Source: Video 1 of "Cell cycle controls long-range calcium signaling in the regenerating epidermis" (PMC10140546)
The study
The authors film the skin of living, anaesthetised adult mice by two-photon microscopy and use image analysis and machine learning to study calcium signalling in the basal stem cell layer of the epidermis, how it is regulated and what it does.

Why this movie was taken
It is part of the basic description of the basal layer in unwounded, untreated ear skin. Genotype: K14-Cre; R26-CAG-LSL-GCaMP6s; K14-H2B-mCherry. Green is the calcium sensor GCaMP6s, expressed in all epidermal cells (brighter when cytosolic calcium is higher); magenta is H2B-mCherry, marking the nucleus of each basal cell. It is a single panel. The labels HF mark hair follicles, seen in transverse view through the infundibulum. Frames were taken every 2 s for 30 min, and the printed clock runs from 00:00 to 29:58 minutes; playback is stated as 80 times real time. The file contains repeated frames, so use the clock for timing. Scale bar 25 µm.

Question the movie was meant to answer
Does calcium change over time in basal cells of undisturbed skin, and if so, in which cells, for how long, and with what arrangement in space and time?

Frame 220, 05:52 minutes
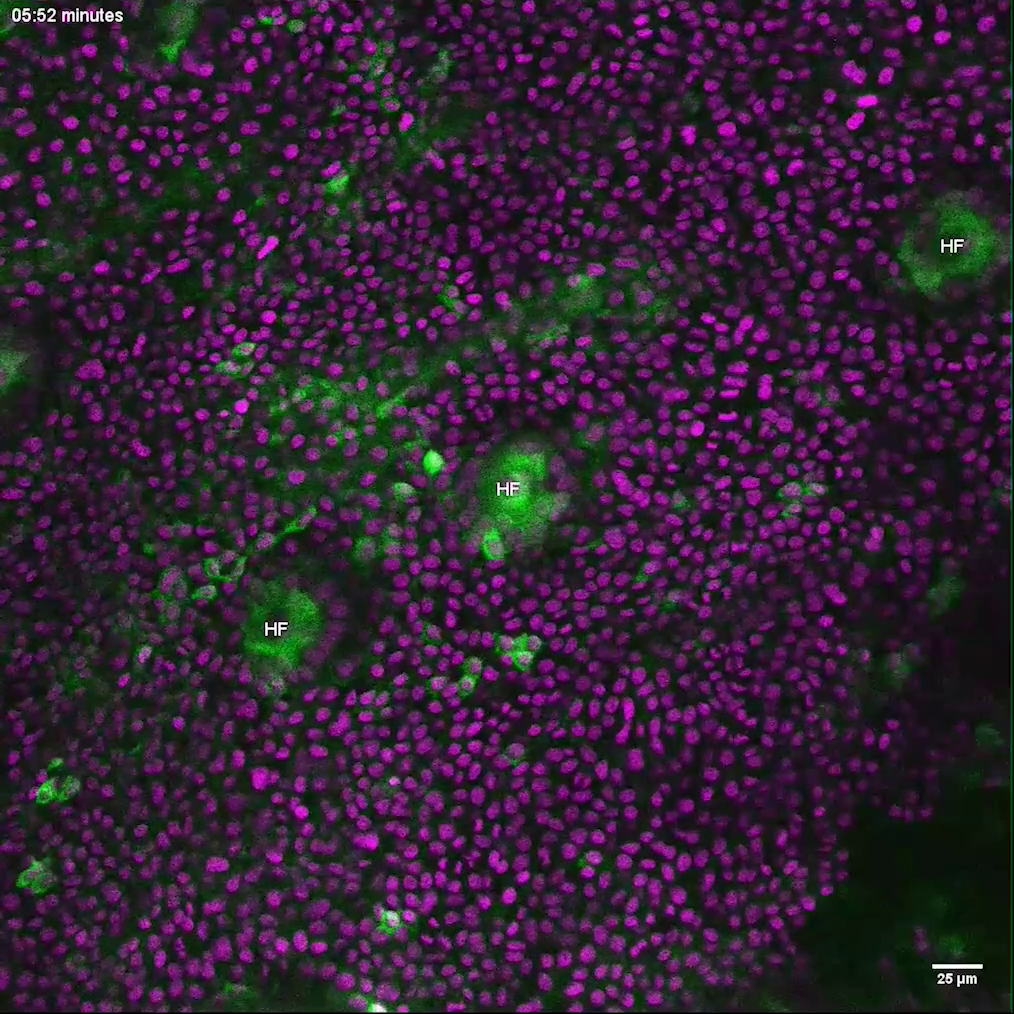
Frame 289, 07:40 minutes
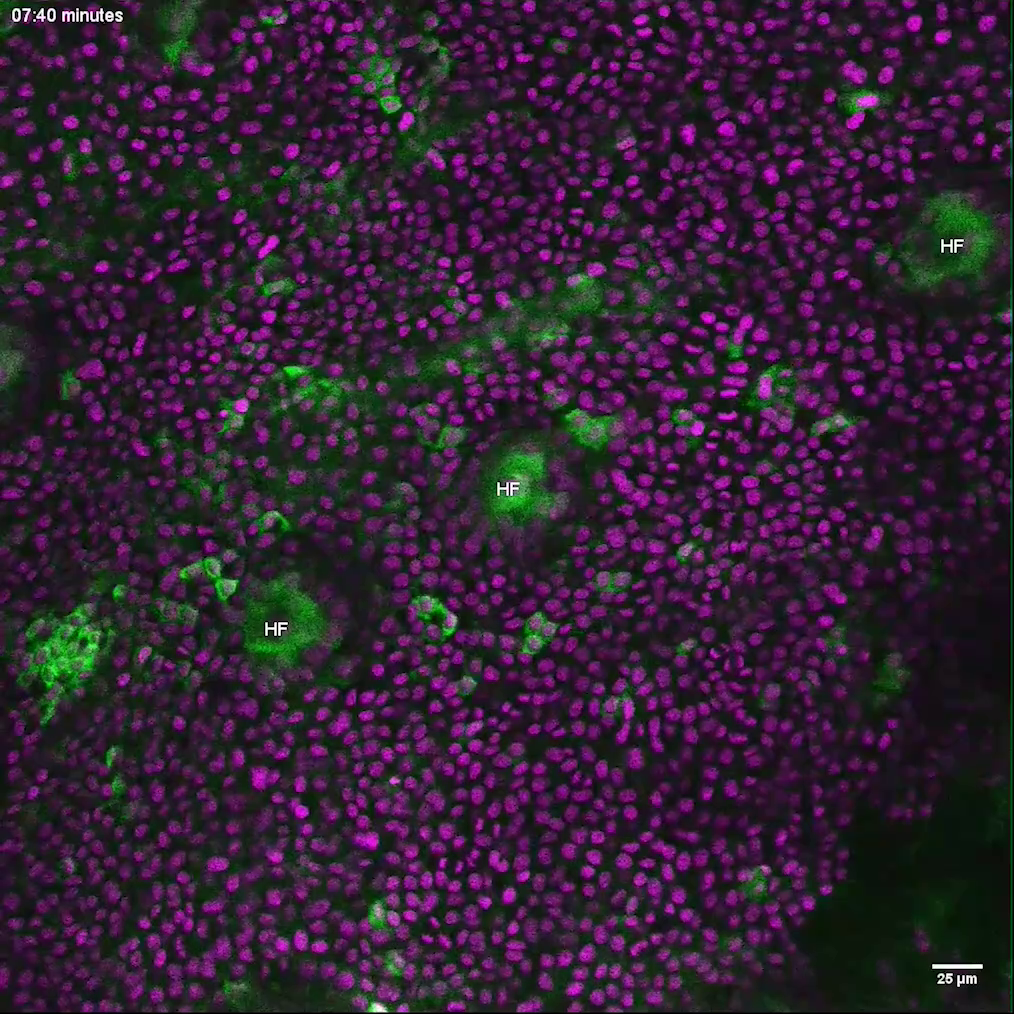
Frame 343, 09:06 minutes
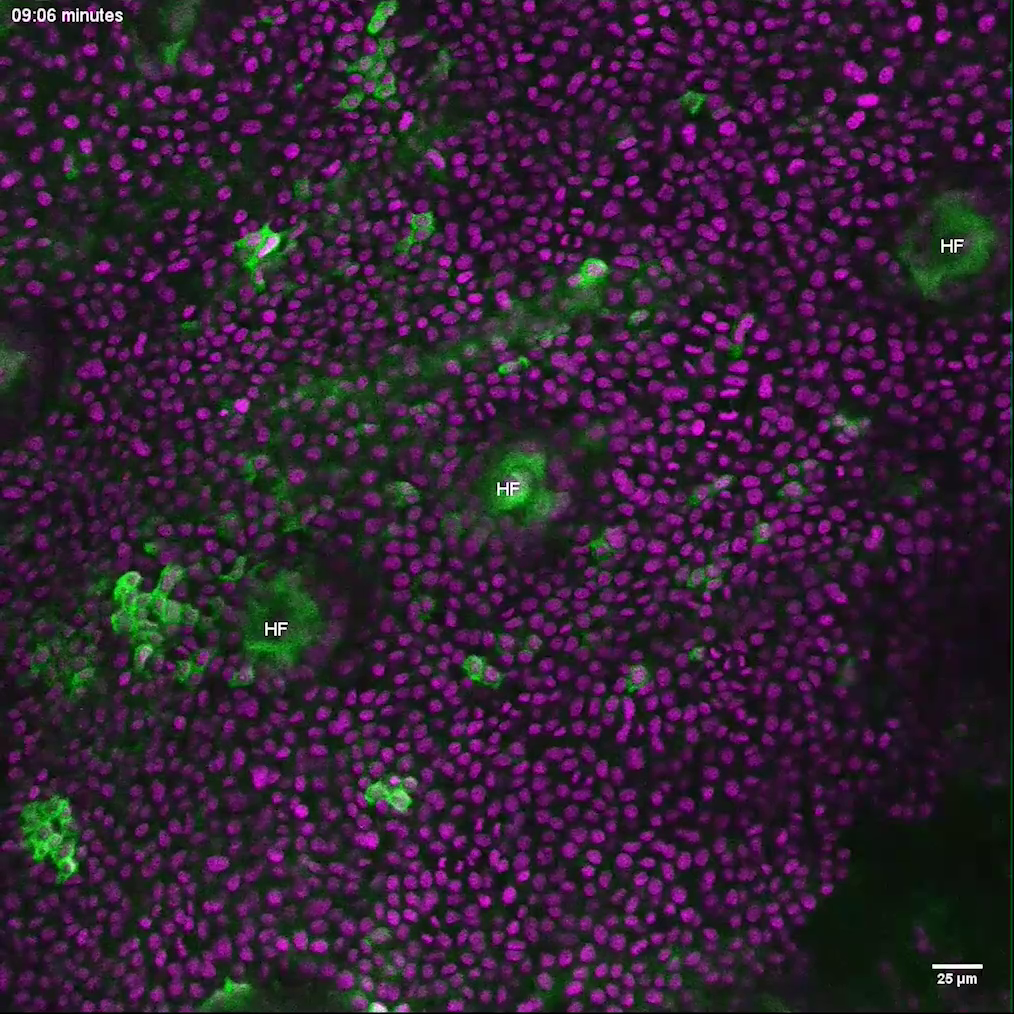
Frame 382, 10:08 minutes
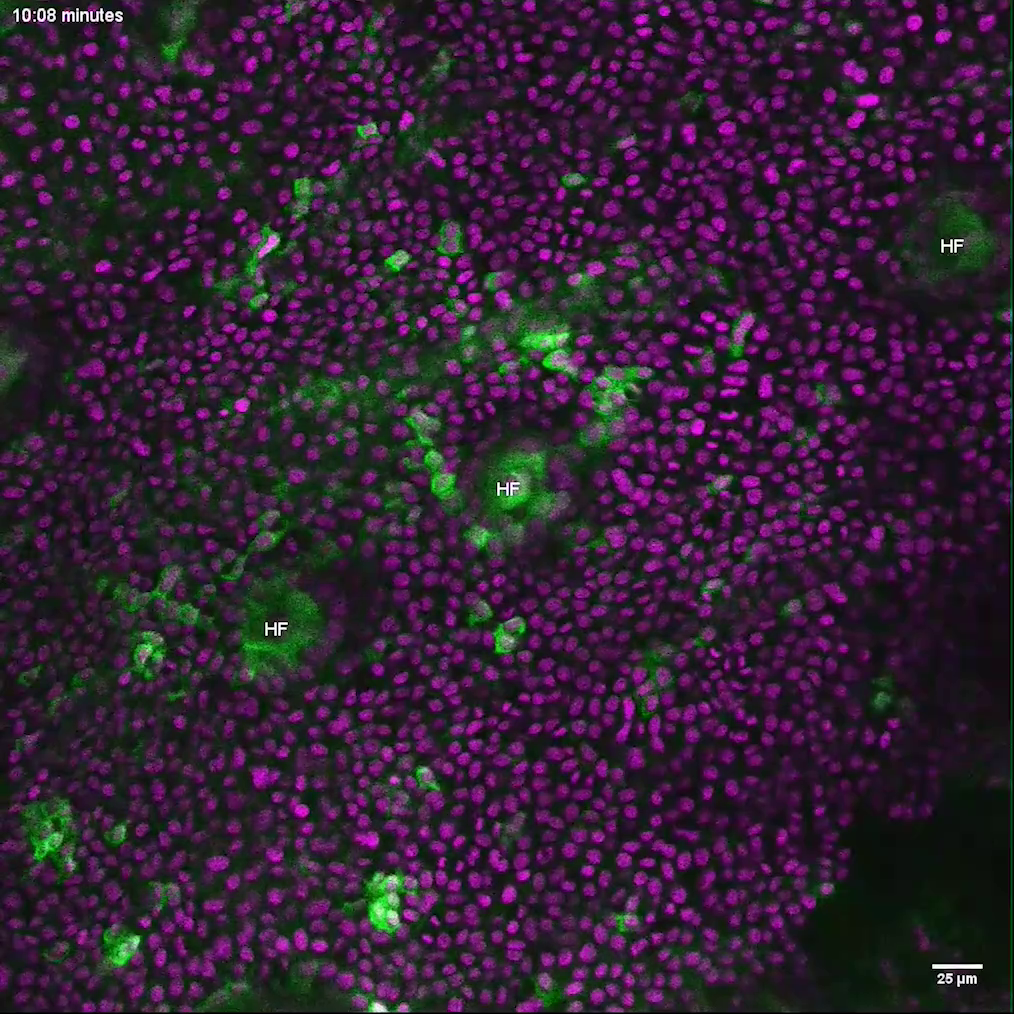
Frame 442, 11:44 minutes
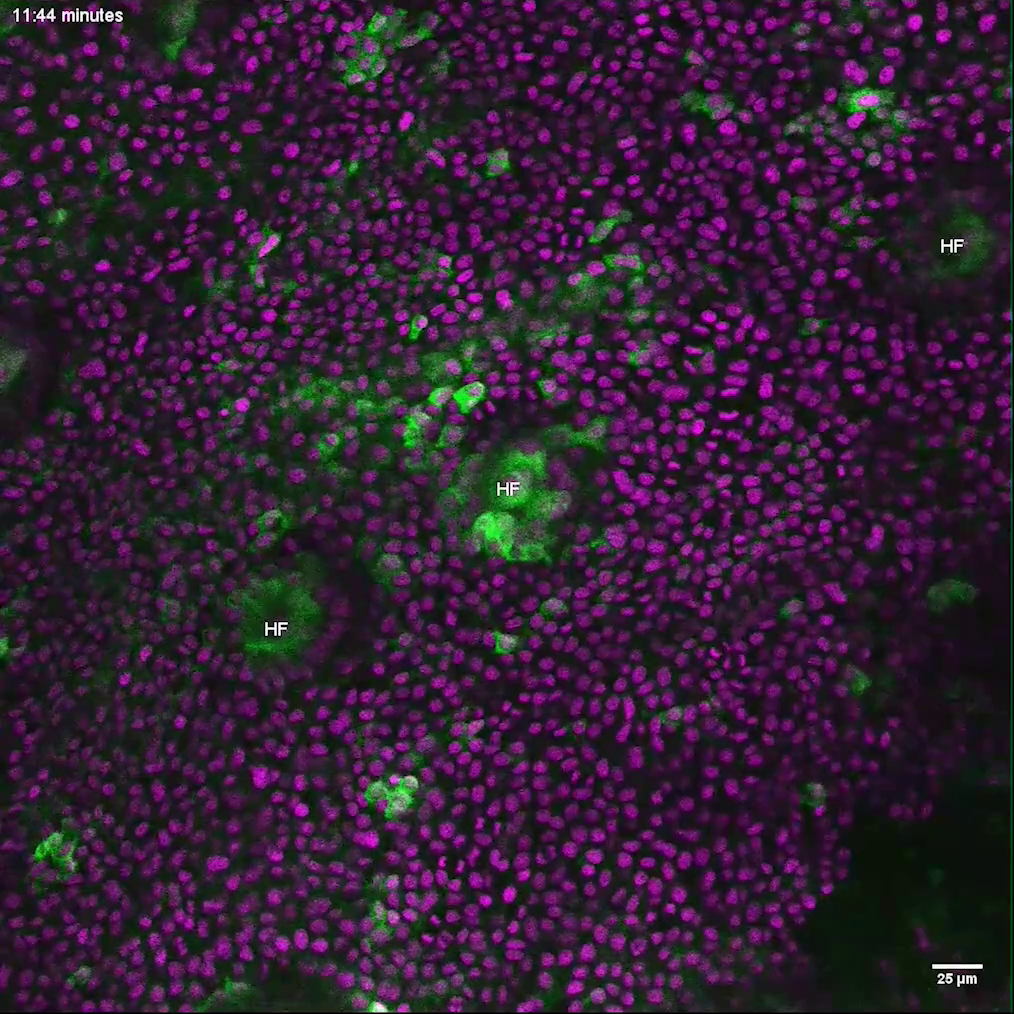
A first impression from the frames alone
A compact cell that fired alone without recruiting neighbours later seems to be the bright link between two large active groups. Seen: a compact, almost uniformly bright cell is lit at about 05:20-06:46 with no comparable group around it. In the close-ups a rounded bright cell sits at the same place relative to the follicle at 12:22, 12:54, 13:12, 13:44, 14:10 and 14:32. There it stands as the neck between the upper band and the bridge group. A weak rounded cell is visible there again at about 19:44 and 22:16. The notes treated the early and late cells as unrelated. Inference: if it is one cell, it is excitable throughout, but whether neighbours respond depends on their state and not only on how high or how long its own calcium stays. Its shape could also mark a special state (before division, leaving the layer, or another K14-lineage cell type).

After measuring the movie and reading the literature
One skin cell flashes alone, later with groups
One small skin stem cell beside a hair follicle stayed bright with calcium for about a minute and a half while none of the cells closest to it stayed lit, and later lit up again after cells around it had become active, but it did not connect the two big active groups because both had begun before it.

Untested first: with one optical plane, no perturbation and no cell-cycle reporter, neither cause nor depth can be decided, and the control crops are too small for a strong repeat test (1 of 49 and 0 of 16 active cells).

The first reader was right that one compact cell beside the middle follicle is bright early and again late. Registration on the nuclei shows one interphase nucleus under every event. It has three large episodes and not two: 5.23-6.83, 9.87-11.04 and 12.27-15.47 min; the glow at 22:16 is below threshold.

The first episode is nearly, not strictly, solitary. None of 5 close neighbours stayed active with it, but 2 of 5 crossed threshold at some point. One close cell and two cells above pulsed briefly 3-13 s after its rise, and a small cluster on its lower left had just ended. Only 17 of 62 lone events in the field are free of any neighbour response, and this is not among them.

The later link is an appearance in space and not in time. Upper cells rose first, then this cell at 12.38 min, and the cell below at 13.34. Six of 27 bridge cells fired before it and 25 of 27 before the cell below; frame 459 shows the bridge lit and this cell dark. It led neither of its 2 group episodes, although in the second its lag behind one neighbour was only about two samples. By the automatic rule it does not even qualify as a group member, since too few close neighbours stay active with it.

The inference that neighbours' state matters gains limited support. Of 527 sustained events, 62 were lone; in 48 of these at least one silent neighbour fired strongly at another time. But only 122 of 287 silent neighbours ever did, so fixed poor responsiveness or weak coupling is as good for the rest. Around this cell, one neighbour is silent in all three episodes, while others change. Follow-on firing after lone events was slightly above chance and not significant (14 against 8.0, p=0.11; 17 against 9.3, p=0.06). Refractoriness and a shared extracellular drive remain open.

A special cell state lacks support: its filled look is average (56th percentile of 633 cells), its nucleus matches its basal neighbours, and it does not divide. A suprabasal position is not excluded.

The behaviour is of a described kind. The paper reports isolated, clustered and wave events, and Fig. S1 plots a repeatedly spiking cell and cells with separate spikes before a wave. An earlier mouse ear study reports the same three patterns, and a fly model explains lone spikes by neighbours below threshold. What remains new is a count from one movie, so interest is low.

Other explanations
Shared extracellular drive or diffusing signal reaching cells of differing threshold (0.4, compatible with the above): scattered pulses at 5.4-5.6 min and separately lighting groups fit; across the field neighbour onsets in the 19 s after a lone onset were 14 against 8.0 expected (p=0.11; 17 against 9.3, p=0.06 at 36 px), so weak follow-on is neither shown nor excluded. No perturbation to test it.
Tail of the small 3.5-5.1 min cluster on its lower left, with refractory neighbours (0.4, compatible): cells 3 and 4 and the cell itself had just been active.
Fixed poor responders or weak coupling (0.4, compatible): cell 1 is silent in 3 of 3 episodes, cell 2 fires in 1 of 3, b in 2 of 3.
Two different cells: rejected by tracking (<0.03).
Suprabasal or special cell (0.1): H2B brightness and its decline match neighbours; filled look is average (centre/ring 1.05, 56th percentile of 633 cells). No depth data.
Mitotic (0.02): interphase nucleus throughout.
Gateway between groups (0.05): order is against it.

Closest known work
Nearest: PMC10140546 itself (passages and figures opened): same tissue, isolated, clustered and wave events, repeated spiking, traces of cells with separate spikes before a wave (S1B). 
PMC5919969 (passages opened): mouse ear basal layer in vivo, same three patterns, single-cell spikes commonest (median about 4 s), some cells repeat; a rare oval bright cell, larger than basal keratinocytes, sits in a cluster. Differs: this cell is compact, lone for about 90 s, and leads no cluster.
PMC8601605 (passages opened): fly wing disc model in which initiator cells spike alone unless standby cells are near threshold; the same idea as the inference, in another tissue and largely modelled.
PMC5317010 (passages opened): fly discs, spikes, waves and refractory periods.
Left as new: only the cell-by-cell count that 48 of 62 long lone events had a silent neighbour able to fire at another time, in one movie.

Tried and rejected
Gateway role: rejected by onset order. Unusual filled shape: rejected, 56th percentile of 633 cells (checks failed on an index error). Different cells: rejected. Lone-firing cells being favoured in groups: not found; both kinds in 16 cells against 33 expected at 30 px, 27 against 37 at 36 px, a deficit that sparse or missed neighbours would also produce. Strict isolation: not met by this cell (2 of 5 touched), met by 17 of 62 lone events. Field-wide recruitment after lone onset: not significant, p=0.11 and 0.06. The three pulses after this cell's lone onset are individually uncommon (4, 8 and 12% at random times) but were chosen after seeing the data.

